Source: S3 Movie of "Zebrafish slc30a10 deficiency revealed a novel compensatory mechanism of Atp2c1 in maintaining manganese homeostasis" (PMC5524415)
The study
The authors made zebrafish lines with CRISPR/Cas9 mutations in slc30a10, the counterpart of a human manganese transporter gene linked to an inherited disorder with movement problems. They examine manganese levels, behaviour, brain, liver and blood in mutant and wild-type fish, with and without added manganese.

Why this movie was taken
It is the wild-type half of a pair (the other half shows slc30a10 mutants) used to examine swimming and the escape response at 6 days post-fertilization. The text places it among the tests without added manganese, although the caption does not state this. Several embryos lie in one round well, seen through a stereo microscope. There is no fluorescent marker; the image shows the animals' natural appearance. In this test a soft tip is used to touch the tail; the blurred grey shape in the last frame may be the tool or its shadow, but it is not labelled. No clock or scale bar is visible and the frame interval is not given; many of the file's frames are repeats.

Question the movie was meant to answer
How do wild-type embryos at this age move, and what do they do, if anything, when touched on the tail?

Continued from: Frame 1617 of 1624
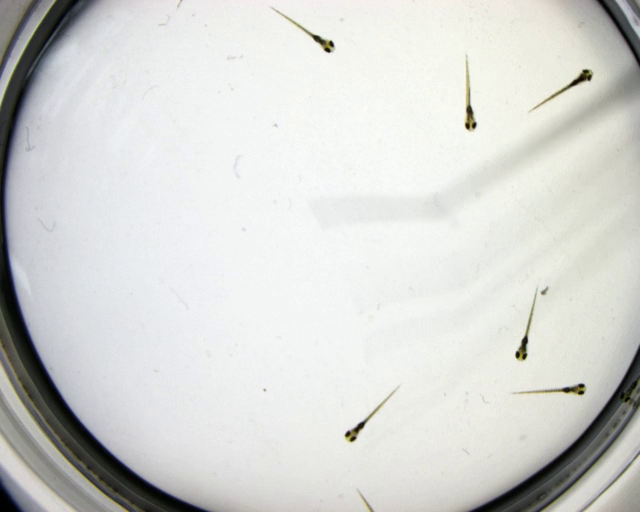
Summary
The touch-to-swim chain of these 6-day wild-type larvae works. The movie has no clock, so times are file frames. From other work, touch neurons in the skin recruit spinal circuits and hindbrain escape cells, either Mauthner cells or their analogs depending on age and skin site (PMC6449028), which bend the trunk.

Until about frame 713 the larvae rested with straight tails, except that the tilted larva pivoted about 10 degrees near 670 and was seen largely righted by 873. The tool crossed the first targeted fish at 545–713 without effect. That fish escaped about one body length near 769, as the tip advanced across its tail. Near 988 it was approached again; it and the fish ahead both bolted, leaving one tail at the edge of view. Another fish escaped near 1290, travelling about one and a half body lengths, and the fish at the near edge launched near 1504. The escapes whose ends can be seen were brief and followed by rest. Small turns away from the tip appeared near 1141 and 1189, between 1269 and 1381, and between about 1370 and 1597. Tool withdrawal, including at 1617, evoked no swimming.

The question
The movie answers this partly. Wild-type larvae mostly rest, with occasional small turns that look spontaneous. When the tip moves close against the tail or flank, the targeted fish swims away quickly and, where its end is visible, stops: intervals 713–805, 873–1045, 1269–1381 and 1393–1597. Comparing 545 with 805, and 1269 with 1617, shows the displacements.

Contact itself, the first bend and latency are unresolved. Tool depth is hidden, frames repeat or blend, and tails twice looked kinked beside the tip (near 1261 and 1462–1492) with their ends unmoved, which fits bent light better than a push. The paired mutant movie carries a clock showing about 89 file frames per second; if this file plays alike, it lasts about 18 seconds and the first undisturbed pause about 4 to 5, but bout rates need a true clock. Mauthner involvement remains unknown, and nothing here compares these fish with mutants.

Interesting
1. A rolled larva righted itself in steps. The fish near the well's edge shows an exposed flank until about 664, pivots under the shaft by 679, is seen closer to dorsal-up by 873, and looks nearly symmetrical after a slow 20-degree turn by 1546. In other work, 6-day larvae correct roll by swimming or by a slight vestibular body bend near the swim bladder (PMC10006170). High confidence in the change, moderate in the cause, since the shaft was overhead at the first step. Film from the side, and compare fish with deflated swim bladders or impaired vestibular input.

2. One fish's escape may trigger another's. Two fish left within the same short window near 988, and a smear reaches from the touched fish to the other's tail tip, suggesting collision or wake. Low to moderate confidence, from one event. Test with high-speed video, spacing fish at set distances, with and without lateral-line ablation.

3. Tail touch may drive mainly forward escapes. Two fish kept near their original heading (turned about 25 degrees by 805 and almost none by 1381), but the last escape probably ended turned by about 80. Touch position could select the motor program, or the turns may simply vary. Low confidence. Compare head and tail touches at high speed, with Mauthner ablation.

